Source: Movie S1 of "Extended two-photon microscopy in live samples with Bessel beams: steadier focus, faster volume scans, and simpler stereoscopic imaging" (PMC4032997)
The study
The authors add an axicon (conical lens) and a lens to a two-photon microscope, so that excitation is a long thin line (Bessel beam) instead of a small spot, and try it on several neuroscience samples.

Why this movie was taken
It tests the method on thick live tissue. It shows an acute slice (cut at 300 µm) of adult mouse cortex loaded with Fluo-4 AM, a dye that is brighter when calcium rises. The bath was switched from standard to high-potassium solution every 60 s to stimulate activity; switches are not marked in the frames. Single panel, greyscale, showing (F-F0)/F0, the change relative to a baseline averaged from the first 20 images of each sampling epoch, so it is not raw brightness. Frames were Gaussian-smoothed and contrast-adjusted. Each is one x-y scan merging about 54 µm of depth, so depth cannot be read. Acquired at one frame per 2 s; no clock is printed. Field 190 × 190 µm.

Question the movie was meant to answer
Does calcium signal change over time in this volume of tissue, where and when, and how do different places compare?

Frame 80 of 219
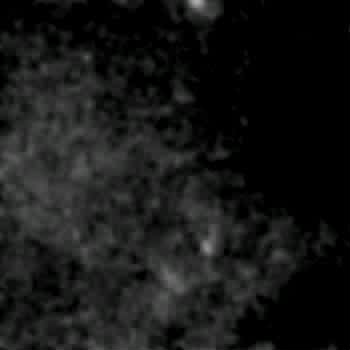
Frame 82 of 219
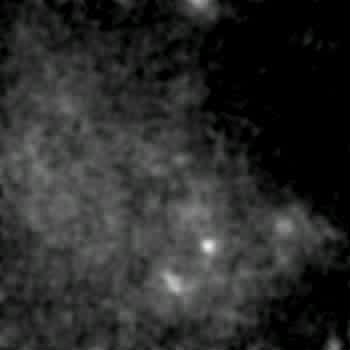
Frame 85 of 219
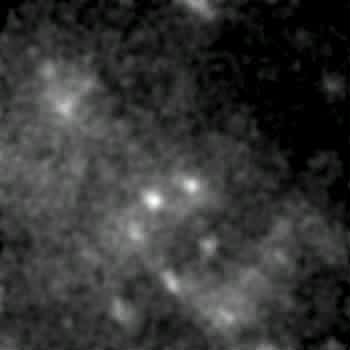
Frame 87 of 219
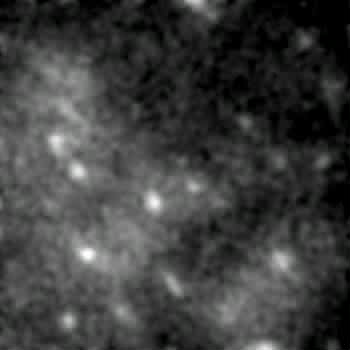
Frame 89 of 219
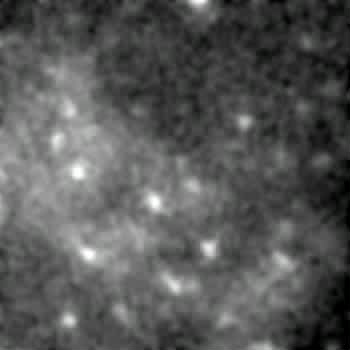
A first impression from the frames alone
A lone cell in the silent half lights before the tissue around it, and perhaps ahead of both broad episodes. At frame 187 (372 s) one compact, cell-sized spot stands out in otherwise black tissue. This is about 8 s before the active-edge flare at 380 s and about 16 s before the quiet half begins to follow. It is faintly present again at 193-194. The same position, within a few micrometres, is among the first quiet-half sites to respond in episode 1 (frames 87-90). A very faint mark lies there at frame 75 (148 s), just before episode 1. My notes called this half silent and missed it. If real, it could be an especially sensitive cell or one reached early by the bath change, so the broad episode need not begin in the active half. Inference: an early sensor or a second entry point for the drive. The frame 75 mark is close to noise.

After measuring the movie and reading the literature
One cell's early flash is already plotted
A single cell in a dark part of a brain slice brightens about 8 seconds before the second broad calcium rise, but 7 of the 10 other marked cells flashed before it, it did not lead the first rise, and the paper already plots its trace as cell 8.

The first reader noticed a cell-sized spot in tissue that looks silent, and asked whether it senses the potassium stimulus before the rest of the slice. Switch times are not recorded, no cell is labelled and there is no second movie, so the cause cannot be tested here. Only timing can.

The spot is real. At frame 187 a compact signal appears in the upper right corner and stays through frame 192, then in most frames until about 203, while the ring round it stays essentially black until the broad rise. None of 505 equally dark control disks holds such a signal, and the image barely shifts at frames 187-189. It comes four frames, about 8 s, before the whole field leaves baseline.

Its lead is not special. Of the 10 other cells that the authors marked, 7 gave a solitary transient earlier, between frames 159 and 175. In the second broad rise one of them, ROI 3, seems to start slightly sooner. In the first broad rise 7 of 10 precede this cell. The faint mark at frame 75 has a near twin at frame 51, which no episode follows for nearly a minute. Nothing spreads outward from the site, which argues against a second entry point for the bath change.

The best reading is one cell's own transient, late in a series of staggered ones. Such a series must have a last member before the next broad rise, so a short lead is weak evidence for a role (inference). Against this, the signal merges into the rise, and one event cannot tell a late solitary transient from an early start.

The 'silent half' is partly a display effect: values below zero are shown as black, while the published trace of this same cell has an ordinary fluctuating baseline.

The source paper already contains the finding. Figure 7 circles this site as ROI 8, 30-40 µm deep, and plots the same step at about 332 s of figure time, which is frame 187 after a 40 s offset. The text does not discuss ROI 8.

The nearest other paper opened reports staggered cell responses to 50 mM potassium, with an early minority, in hippocampal slices with the same dye. Whether ROI 8 is neuron or glia is unknown; the dye favours glia. An early-sensor role on the second exposure remains possible but unlikely.

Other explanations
1. Early sensor or leader cell, such as an interneuron answering potassium first. FOR: an early-responding minority is reported for 50 mM KCl in hippocampal slices; 8 s lead over the field in 1 of 2 episodes. AGAINST: no lead in episode 1; 7 of 10 ROIs flashed earlier; ROI 3 about as early. About 0.07.
2. Second entry point for the bath change. FOR: near the field margin. AGAINST: the ring stays near 0 for more than 10 frames and the upper-right mean rises only at 198; the next early cluster is at centre-left. About 0.04.
3. Motion or registration. FOR: shifts of 2-6 px at frames 184, 190, 196 and 198, black strip at 198; some depth shift cannot be excluded. AGAINST: 0.6 px or less at 187, 188, 189 and 191. About 0.05.
4. Noise or display threshold. AGAINST: persistence, controls and the step in the paper's unclipped trace. FOR: clipping makes the half look silent and may sharpen the onset; the paper's ROI 8 trace shows a small bump just before the step. About 0.06 for 187; about 0.5 for frame 75.

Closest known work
Nearest: PMC4032997 (opened; the source) plots the same cell and event as ROI 8. What is left: only a remark on its timing, which my counts do not support as a leader role.
PMC12839610 (opened): Fluo-4 AM, 300 µm hippocampal slices, 50 mM KCl; staggered responses and an early minority, presumed GABAergic. Same dye, potassium level and staggered onsets. Differs: hippocampus, rat, pharmacology, early rise at application rather than one late solitary transient.
PMC11727817 (opened): Fluo-4 AM in slices reports mainly slow glial signals, some spontaneous; bears on cell identity only.
PMC8663723 (opened): seizure-like events and spreading depolarisation in hippocampal slices; regional initiation in the passages read, no single-cell leader.
PMC4033197 (opened, passages only): synchronised events in cortical slices; no lone-cell lead in those passages.
PMC387267 (abstract only): spontaneous events in single cortical astrocytes, Fluo-4 AM, in vivo.

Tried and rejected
Single-frame particle (rejected). Noise crossing (rejected for 187 with 505 controls, not for 75). Frame shift (rejected laterally for 187-189). Duplicate frames (none). Lead in episode 1 (rejected). Spread from the site (ring stays dark). Frame 75 as predictor (equal blip at 51, no episode). My first detector missed the solitary transients of ROIs 2, 3 and 11 because of falling baselines; a local step test found them. My earlier statement that no other ROI joined the second rise before this one was too wide, because of ROI 3. Literature searches: checks.

